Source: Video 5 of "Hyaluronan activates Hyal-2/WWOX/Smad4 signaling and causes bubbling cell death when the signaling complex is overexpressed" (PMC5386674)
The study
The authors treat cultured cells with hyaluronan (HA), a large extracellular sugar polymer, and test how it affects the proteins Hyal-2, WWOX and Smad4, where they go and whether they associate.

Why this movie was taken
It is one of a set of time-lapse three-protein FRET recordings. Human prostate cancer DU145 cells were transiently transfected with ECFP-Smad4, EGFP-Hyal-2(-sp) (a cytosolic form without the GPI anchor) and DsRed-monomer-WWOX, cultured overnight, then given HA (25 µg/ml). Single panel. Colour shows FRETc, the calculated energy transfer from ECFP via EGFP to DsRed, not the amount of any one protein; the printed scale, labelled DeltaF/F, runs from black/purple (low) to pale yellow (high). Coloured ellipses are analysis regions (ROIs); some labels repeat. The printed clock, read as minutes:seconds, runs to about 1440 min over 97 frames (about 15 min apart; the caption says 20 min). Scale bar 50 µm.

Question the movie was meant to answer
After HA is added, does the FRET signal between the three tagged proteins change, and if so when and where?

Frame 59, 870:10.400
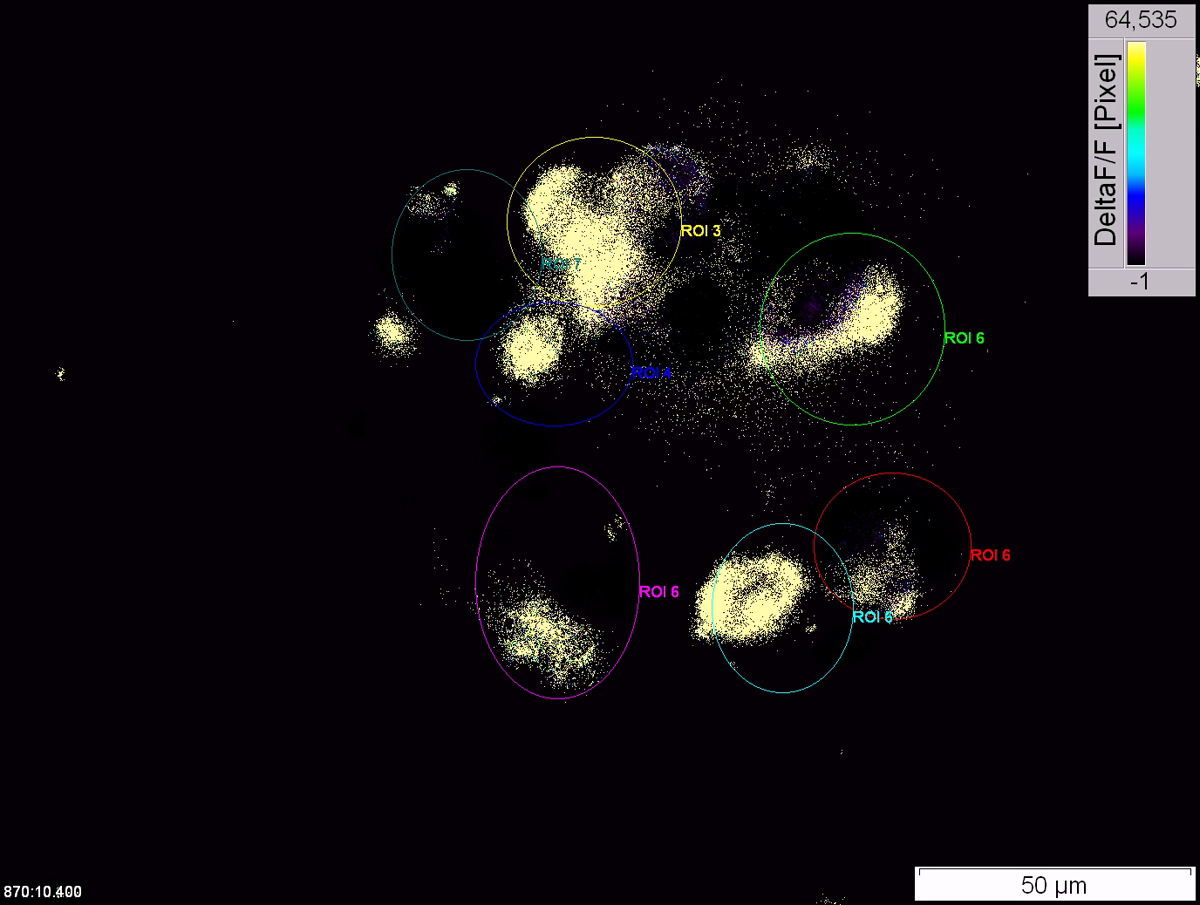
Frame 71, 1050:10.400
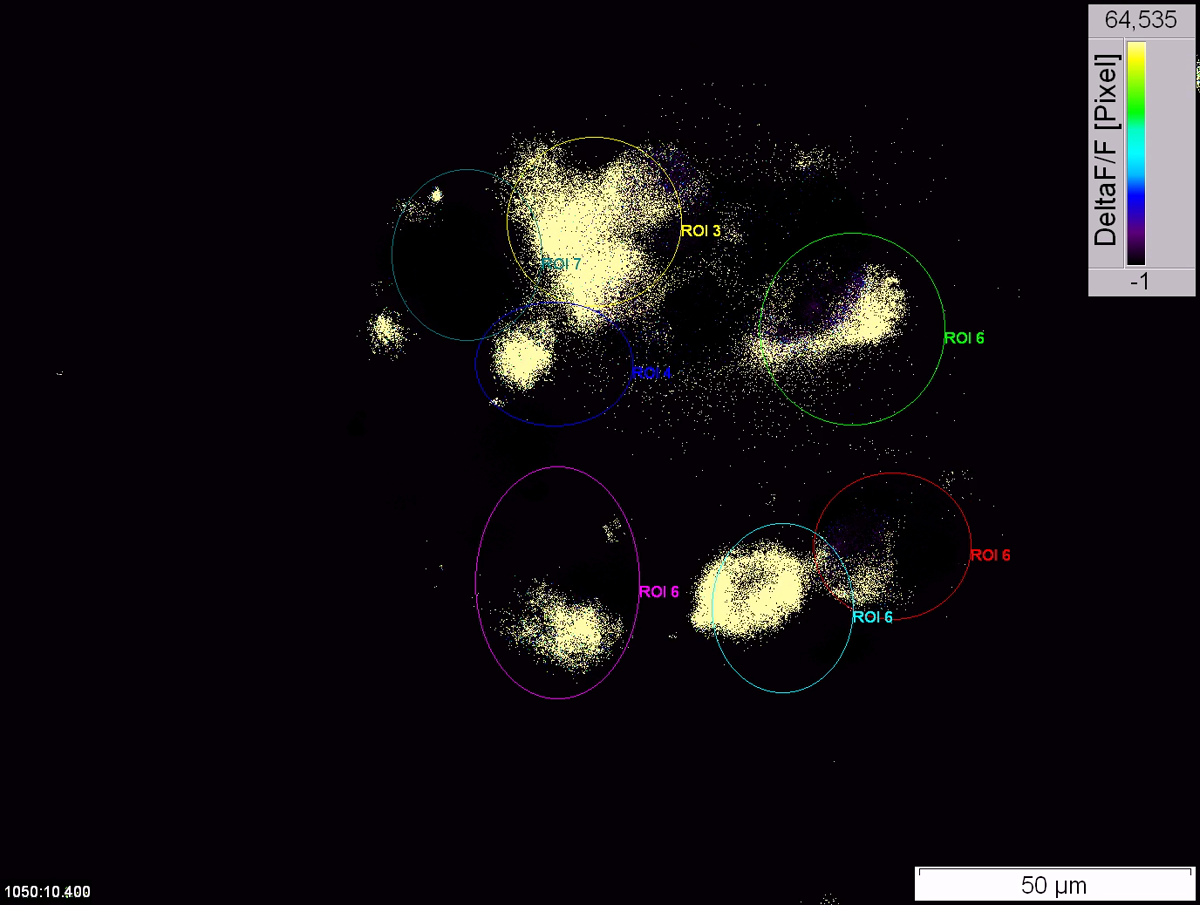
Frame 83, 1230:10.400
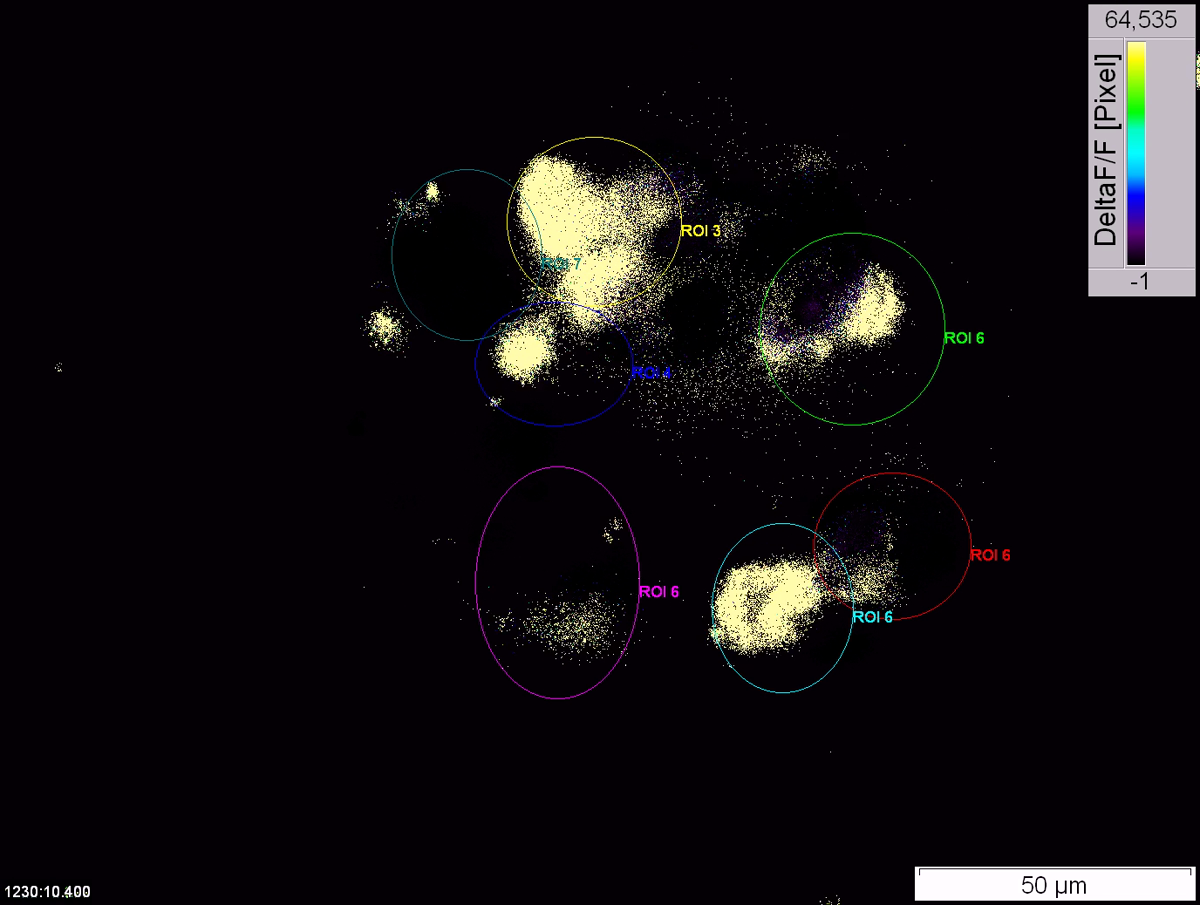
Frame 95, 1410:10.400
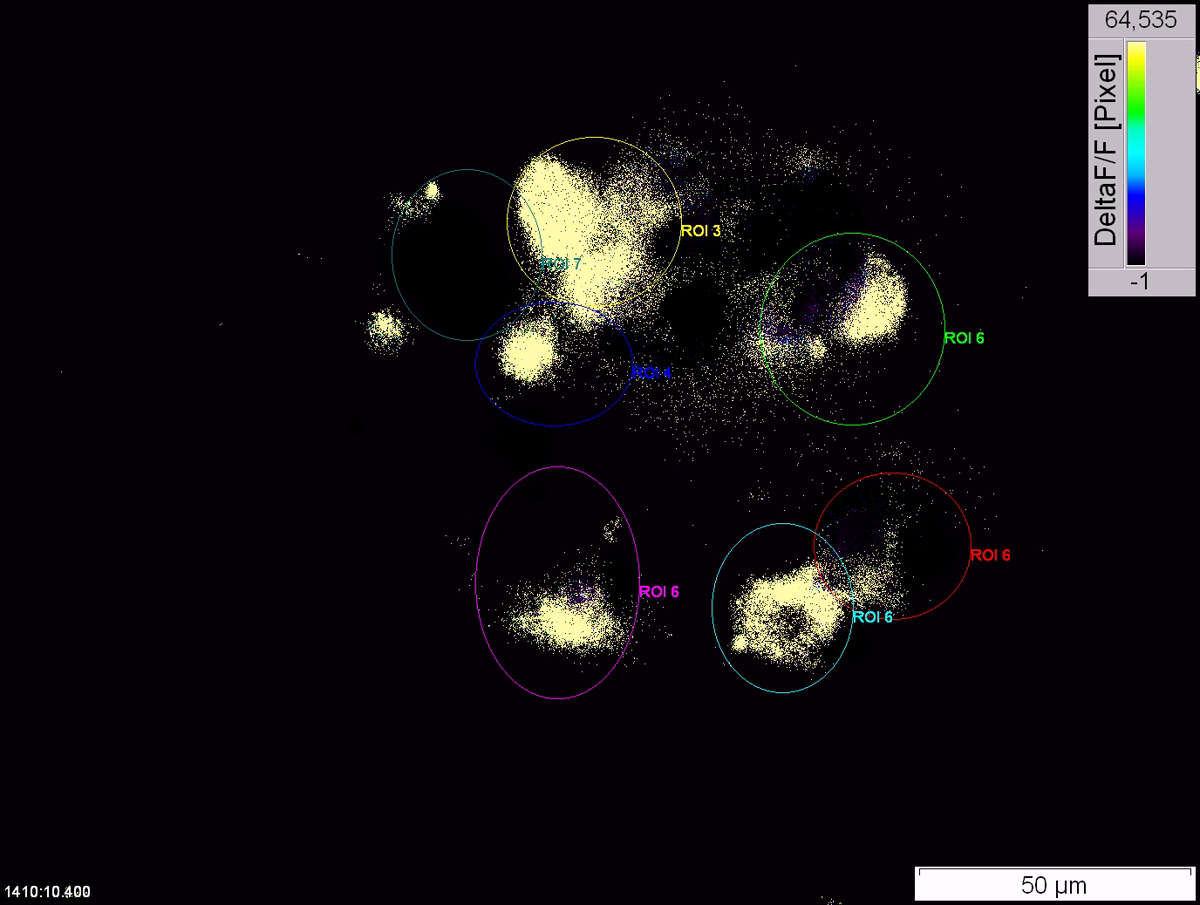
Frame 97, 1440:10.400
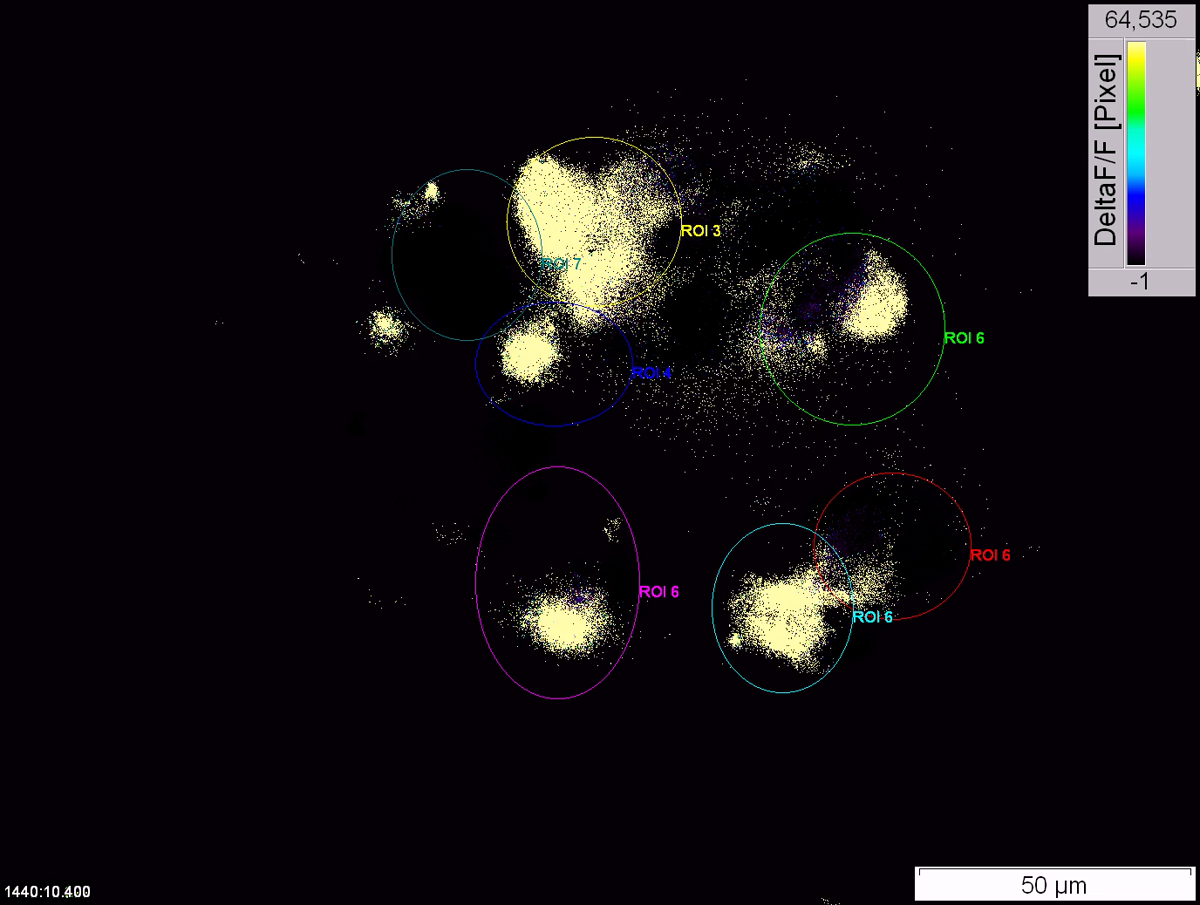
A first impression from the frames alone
The dim centre fills, reopens wider, then closes again in the hours before and during surface eruption. The ring is narrower and uneven at 1230 min, nearly filled at 1275-1305, open again at 1350, opened to a clear central hole at 1410, then lobed and nearly solid at 1440. The companion bright-field notes place vigorous bubbling at 1410 and refractile lobes at 1440. The first filling therefore comes about two hours before the recorded bubbling. It could be rounding of cytoplasm over the nucleus, leakage of the tagged proteins through a failing nuclear envelope, or reversible nuclear entry. The reopening argues against simple one-way rupture. The background does not explain a reversible change before death, and this is one cell.

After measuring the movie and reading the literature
A shifting cell body mimics a refilling nucleus
In one dying prostate cancer cell a dim patch in the energy-transfer map fills and reopens, but it lies at the left edge of a moving round cell body and changes when that body moves, so shifting, overlapping parts explain it better than proteins entering and leaving a nucleus, which nothing in the movie marks.

The first reader saw a dim centre fill, reopen and close in a cell about to erupt, and asked whether tagged proteins were entering a nucleus. What would settle that, a nuclear marker, a z-stack, an inert volume marker or raw channels, is missing. The cause is therefore untested, and everything here concerns one cell.

The brightness change is real. In a fixed patch the saturated fraction is 0.46 at 1230 min, 0.80-0.90 at 1260-1290 and 0.29-0.34 at 1350-1365, against a sampling error near 0.04. The merged movie of the same cell agrees (rho 0.89). Eruption begins between frames 94 and 95, about two hours after filling.

Bright field changes its meaning. The ring is a crescent on the left plus signal in the right part of a round body; the dim area is the pale left limb and the cleft between. The body's centre stays 86-99% saturated up to frame 93, and the hole at 1410 min is in a different place. Similar swings occur earlier, near-filled at frames 73-78 and reopened at 80.

The dim patch follows the body's movement. As the body steps right, the patch darkens: frame-to-frame rho -0.74 in frames 74-94 and -0.58 in the independent earlier stretch, so this is not just a shared trend. One test went against the simplest version. A patch moving with the body still swings from 0.53 to 0.91 to 0.23, so sliding alone fails. Changing overlap with the crescent, rotation or tilt is my inference at about 60%. Whole-field focus change, real internal redistribution and reversible nuclear entry remain possible; the magenta cell dips at two of the same frames, though it stays low while the target fills.

The display also misleads elsewhere. Where the merged movie has signal, the main map shows it 52% of the time outside frame-1 cell positions but 9% inside; division by a first-frame baseline is the likely reason. The partner's dim 'residual body' is such a case; the target's hole is not.

In other movies the full cycle appears in 0 of 3 independent recordings at the frames sampled. One cell in the free-fluorophore control fills late, from 0.05-0.08 at frames 85-90 to 0.41 at frame 100, without reopening, so late filling does not need the interacting proteins.

Figure 7H shows this cell as one still and 7D plots only averages. Transient envelope rupture is known from nuclear reporters; none is present here.

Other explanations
(a) Focus or whole-field exposure, about 15% as main cause. FOR: a distant cell (magenta ROI) also dips at f83 and f92; detrended rho 0.43-0.46; patch against magenta total rho 0.43, against top cells 0.44 (p about 0.05). AGAINST: magenta stays low at f85-86 (805, 696) while the target fills; raw rho with the target circle 0.06; static-debris contrast does not track it.
(b) Reversible nuclear entry or envelope leak and repair, about 10%. FOR: the limb itself fills and clears in the body frame; the pale area could be an eccentric nucleus; precedent in PMC7184752. AGAINST: no nuclear marker; frame-to-frame link with body movement; similar swings hours earlier.
(c) Real redistribution of signal within the body not involving a nucleus (vacuole, cytoplasmic flow), about 10%. FOR: same body-frame result. AGAINST: same movement link; untested.
(d) DeltaF/F baseline burn-in, under 3% as cause. SHOWN elsewhere in this movie: where merged signal is on, the main map is on 52% of the time outside frame-1 cell positions, 9% inside, 8% at the partner body, so the 'residual body' is artificially dim. About 11% of the target's merged signal falls in such positions, but the hole does not, and the merged movie shows the same change.
(e) One-way rupture, about 2%: does not predict reopening.
(f) Pixel noise: excluded (change about 0.4, SE about 0.04; both movies agree).

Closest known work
Nearest is PMC5386674 (source, opened in passages, Figure 7 viewed): same cell as one still, claims nuclear localisation and bubbling; what is left is only the time course of a dim patch in one cell. PMC5864757 (same group's tri-FRET review, opened in passages): same experiment, claims relocation to the nucleus, reports early DAPI uptake; no fill-reopen cycle seen. PMC4480731 (UV/cold-shock bubbling death, opened in passages): nuclear EGFP leaks outward into the bubble; not cyclic. PMC7184752 (nuclear envelope in apoptosis, opened in passages): transient repetitive rupture and early entry of large molecules, shown with nuclear reporters; would be the known kind if a nucleus were shown here. PMC8928808 (nuclear rupture, opened in passages): anomalous nuclear entry with DNA-binding reporters. Search hits only, not opened: PMC12583611, PMC9617480.

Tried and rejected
Simple sliding of a rigid pattern: rejected, a patch moving with the body varies almost as much as the fixed one. Largest-component segmentation failed at f91-92; the convex hull that replaced it still fails at f92; a fixed patch was used as well. The hole search in a check wandered to the outer edge and was replaced by a check. Global dimming and debris focus did not explain the cycle but are not fully excluded. Burn-in is real for the partner, not for the target's hole. s010 hull values at frames 75-80 took only the bright spot and were not used. The 'left edge' in a check is clipped by its search window and was not relied on. Of four merged or main body-frame checks on frames 74-94 and 53-73, frame-to-frame rho with x is -0.51 and -0.66 late but 0.21 and -0.30 early, so the limb's own link with movement is inconsistent.

